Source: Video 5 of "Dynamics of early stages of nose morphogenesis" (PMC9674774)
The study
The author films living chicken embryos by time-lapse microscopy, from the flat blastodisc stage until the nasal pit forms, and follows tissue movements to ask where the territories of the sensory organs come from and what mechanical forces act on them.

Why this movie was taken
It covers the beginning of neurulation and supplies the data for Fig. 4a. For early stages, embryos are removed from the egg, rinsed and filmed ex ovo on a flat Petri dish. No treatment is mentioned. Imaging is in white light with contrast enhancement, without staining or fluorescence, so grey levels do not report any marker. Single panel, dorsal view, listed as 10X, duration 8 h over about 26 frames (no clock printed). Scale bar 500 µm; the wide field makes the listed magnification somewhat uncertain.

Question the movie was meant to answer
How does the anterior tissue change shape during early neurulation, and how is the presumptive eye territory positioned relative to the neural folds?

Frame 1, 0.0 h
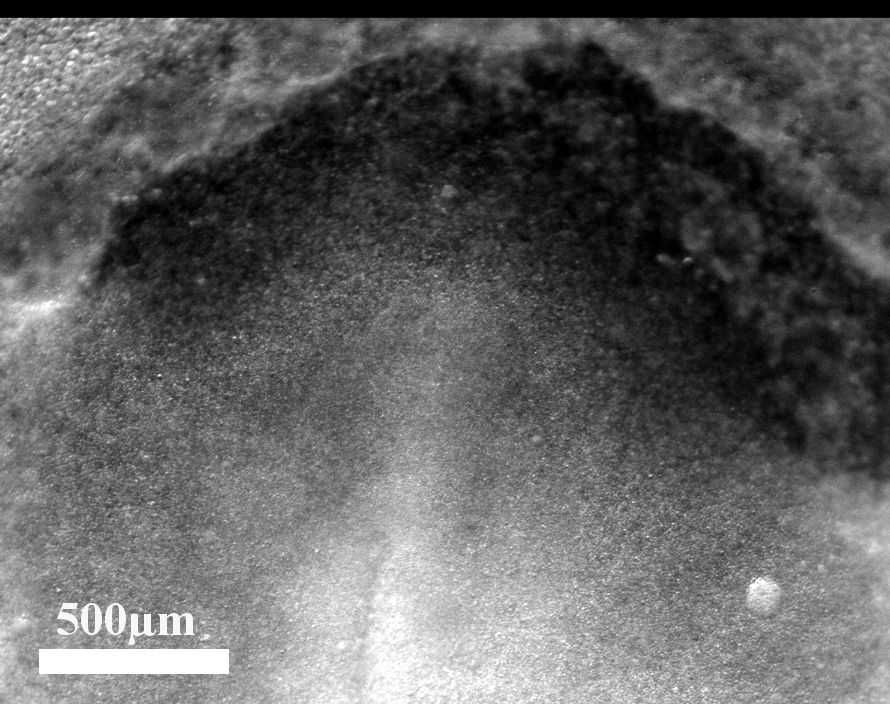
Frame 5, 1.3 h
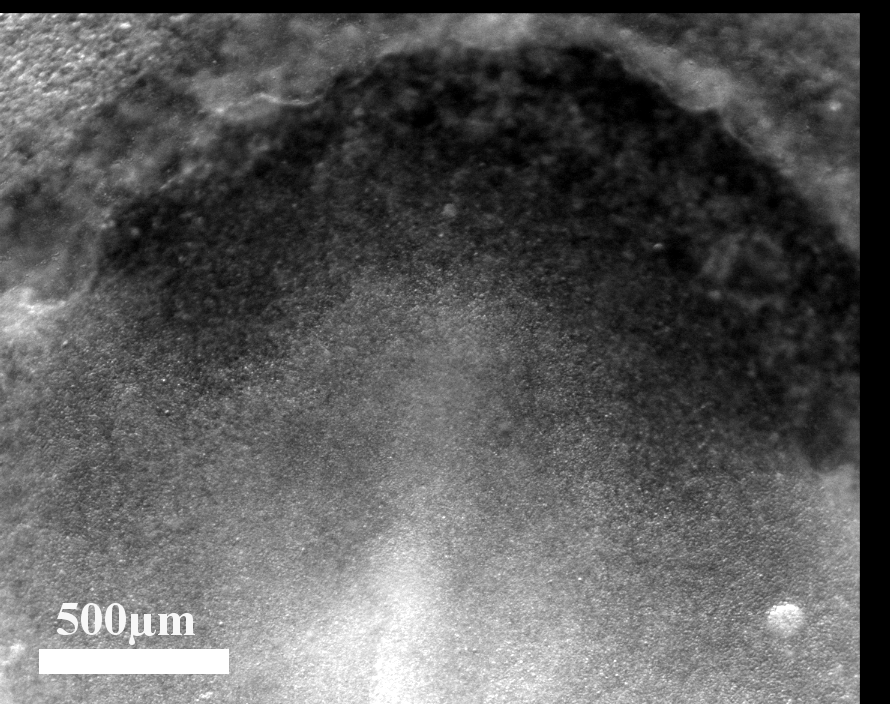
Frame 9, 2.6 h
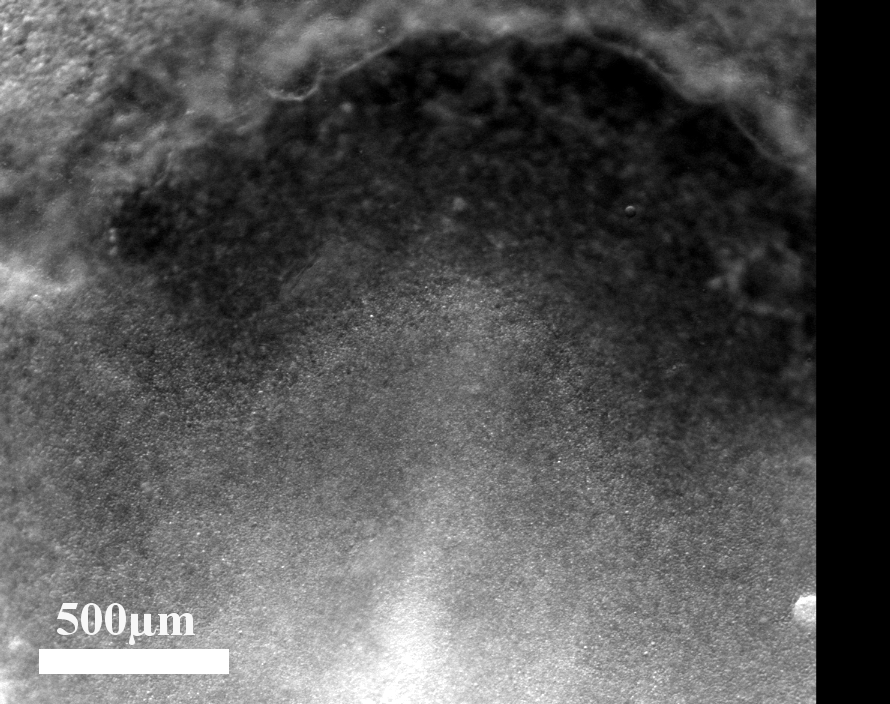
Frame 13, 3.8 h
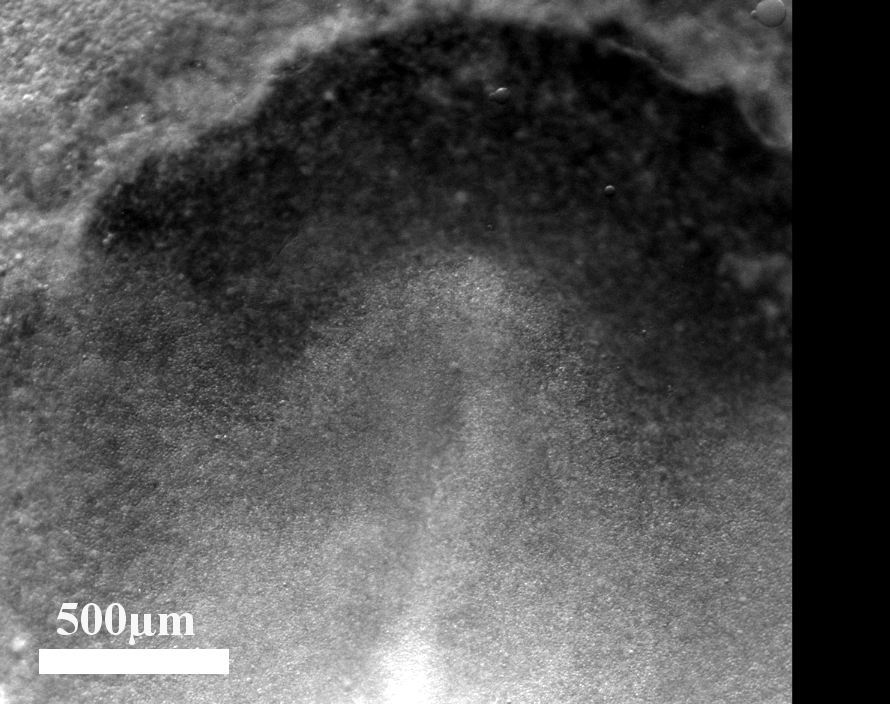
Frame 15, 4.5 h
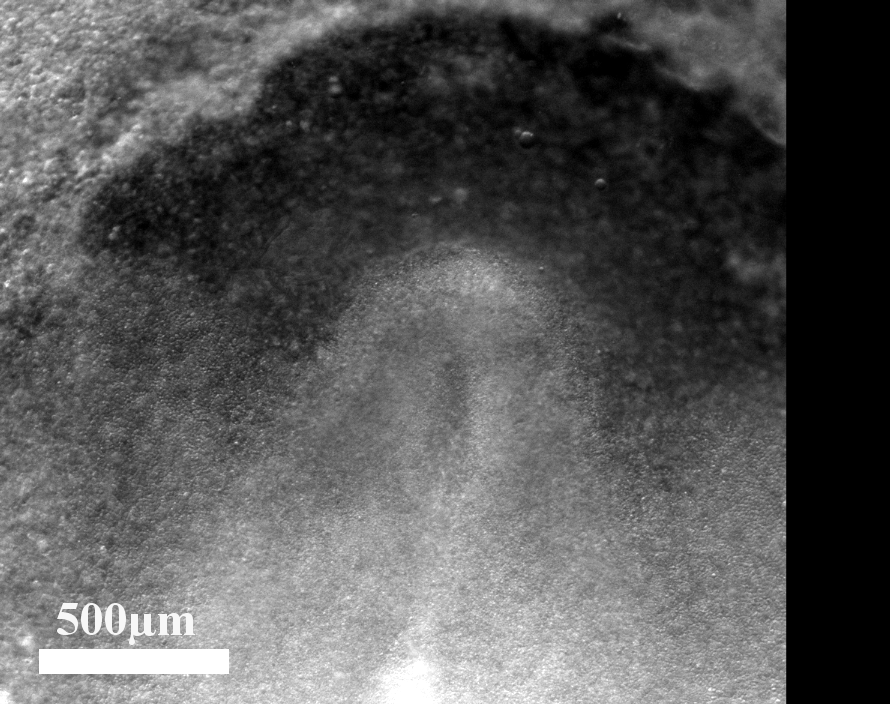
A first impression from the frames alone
Neighbouring features in the anterior crescent travel in opposite directions, as if two tissue layers slide over each other. At 0 h a sharp bright speck lies close to a diffuse ring-like structure. The speck then moves smoothly toward the midline and forward, by roughly 200-250 µm in each direction relative to the midline spot by 4.5 h (read by eye from the contact sheets). Over about the first 3 h the ring drifts outward and slightly backward, by roughly 100 µm. Features that began side by side therefore separate by a few hundred µm. The speck's smooth path is unlike the jump of the loose body seen near 4 h. One reading is that the surface epiblast flows toward the head while the deeper hypoblast, endoderm or germ-wall layer spreads outward, so the layers shear. That would mean the outward 'area pellucida expansion' in the notes mixes two layers. A speck sliding over the surface, or a migrating cell, remains possible.

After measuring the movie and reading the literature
A loose ball, not sliding tissue layers
In one filmed chick embryo, a small bright ball really moves against its neighbours, but the fine tissue texture around it moves with those neighbours, so the ball is most likely loose and is not evidence that two tissue sheets slide past each other.

What could not be tested comes first: the film has no stain or depth, so neither the speck's identity nor which tissue layer carries each texture is known. Everything about the speck rests on one body in one embryo.

As the chick head begins to fold, the first reader saw a bright speck in the dark anterior crescent move toward the midline while a ring beside it drifted outward, and proposed surface epiblast sliding over a deeper layer.

The opposite motion is real. Relative to the midline spot the speck goes 261 µm inward and 213 µm forward by 4.5 h, in 14 of 14 steps; the ring goes 82 µm outward and 74 µm backward by 3.2 h.

The explanation fails the reader's own test. With the speck masked, the two finest texture bands around it move outward in 11 and 12 of 14 steps, and in all four bands the texture step is more outward than the speck's in 14 of 14 (38 px half-window). The same tracker on the unmasked speck finds inward motion in 14 of 14. Texture from the speck's first position moves with the ring. Against this, smaller windows contain one inward jump, and the coarsest band is ambiguous and in the smallest window outward in only 5 of 14. The speck is a smooth ball about 27 µm wide, gone from its place in frame 17. Two other loose-looking bodies also move independently of nearby texture. A loose body is most likely; what drives its smooth path is untested and a crawling cell is not excluded.

Away from the speck, coarse blotches move outward or forward past fine grain at roughly 10-14 µm/h, main component of the same sign in 14 of 14 frames in each of three regions, mirror-symmetric. A synthetic single sheet gives none. Against: one of three band choices does not grow at two-frame lag, another only partly; the midline neural region also shows some; Video 3 agrees weakly on the flanks but is opposite in the crescent; two coarser movies show nothing coherent. Layer shear is one reading; relief shading is another.

Such shear would be ordinary: labelled chick mesoderm moves anterolaterally between epiblast and endoderm (PMC12578438). The source paper treats the disc as one sheet; Fig. 4a and the Video 5 legend concern the neural-fold kink.

Verdict: observation confirmed, layer reading of the speck not supported, one unreplicated fine/coarse lead.

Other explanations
1. Epiblast carrying the speck inward over an outward-moving deep layer: about 4%. For: the speck's smooth path. Against: fine texture moves outward; fine/coarse difference near the speck's start is zero within error in x at lag 1 (0.05±0.10, 0.33±0.27, 0.19±0.19 px/frame). This test fails if the fine grain there is not epiblast; optical sectioning with labels is the missing test and cannot be run here.
2. A living cell crawling on the surface or between layers: about 5%. For: smooth path. Against: ~100 µm/h for a round ~27 µm body, and abrupt loss. Needs a stain; not runnable.
3. Registration, drift or focus artefact: <1%; speck and ring separate within the same frames.
4. Separate lead, real layer shear on the flanks and in front: about 40%. For: coarse minus fine, px/frame: left (-1.19,-1.14), right (1.29,-0.22), front (0.11,-1.27), SE 0.07-0.16; main component same sign in 14 of 14 frames in each of 3 regions; mirror-symmetric map. Single-layer synthetic 0.00-0.03; two-layer synthetic recovers about half. Against: no depth; could be relief shading or changing contrast under double-slit light; the midline neural region, not expected, shows (0.41,-0.67); one of three band choices does not grow at lag 2 (left -0.14,+0.12; right x 0.44 against 0.58 at lag 1), and with another the left y does not grow; speck-area y at lag 2 is +1.12±0.34 in one band choice, so local zero is not uniform; Video 3 crescent has the opposite sign (+0.53±0.07 px per two frames, 0 of 19 negative).

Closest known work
PMC12578438 (opened, passages), nearest: labelled chick mesoderm moves anterolaterally between epiblast and endoderm as a meshwork with holes edged by 10-20 cells. Same: direction, and roughly the scale (inference), of the coarse-versus-fine difference. Differs: labelled cells near the streak around HH4; no comparison with fine epiblast grain in unstained head-region film. Left as new: only that band-split tracking of unstained film gives a mirror-symmetric difference in 1 embryo, cause untested.
PMC9674774 (source, opened): same movie, one-sheet analysis.
PMC7511600 (opened, passages): cells migrate outward after ingression beneath a converging epiblast; makes layer shear expected.
PMC12137940 (opened, passages): extraembryonic epiboly versus embryonic contraction, earlier epithelial flow.
PMC3365023 (opened, passages): matrix texture at HH5-7 in quail; no layer sliding at this site in the passages read.

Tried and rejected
- Speck as epiblast marker: fine texture goes the other way.
- Drift as cause of opposite motion: removed by the midline reference.
- Single-layer velocity-gradient bias of band-split tracking: synthetic warp gives 0.00-0.03.
- Fixed camera pattern: unlikely, fine texture moves further than coarse in the lower-left flank (inference).
- Clean repeat in Video 3: flanks (y) -0.20±0.04 and +0.08±0.03 px per two frames, but crescent opposite. Videos 4, 6: none seen, too coarse.
- Coarsest-band tracking near the speck: ambiguous, not relied on.
- A check frame differences are unreliable (probable integer wrap-around) and unused.

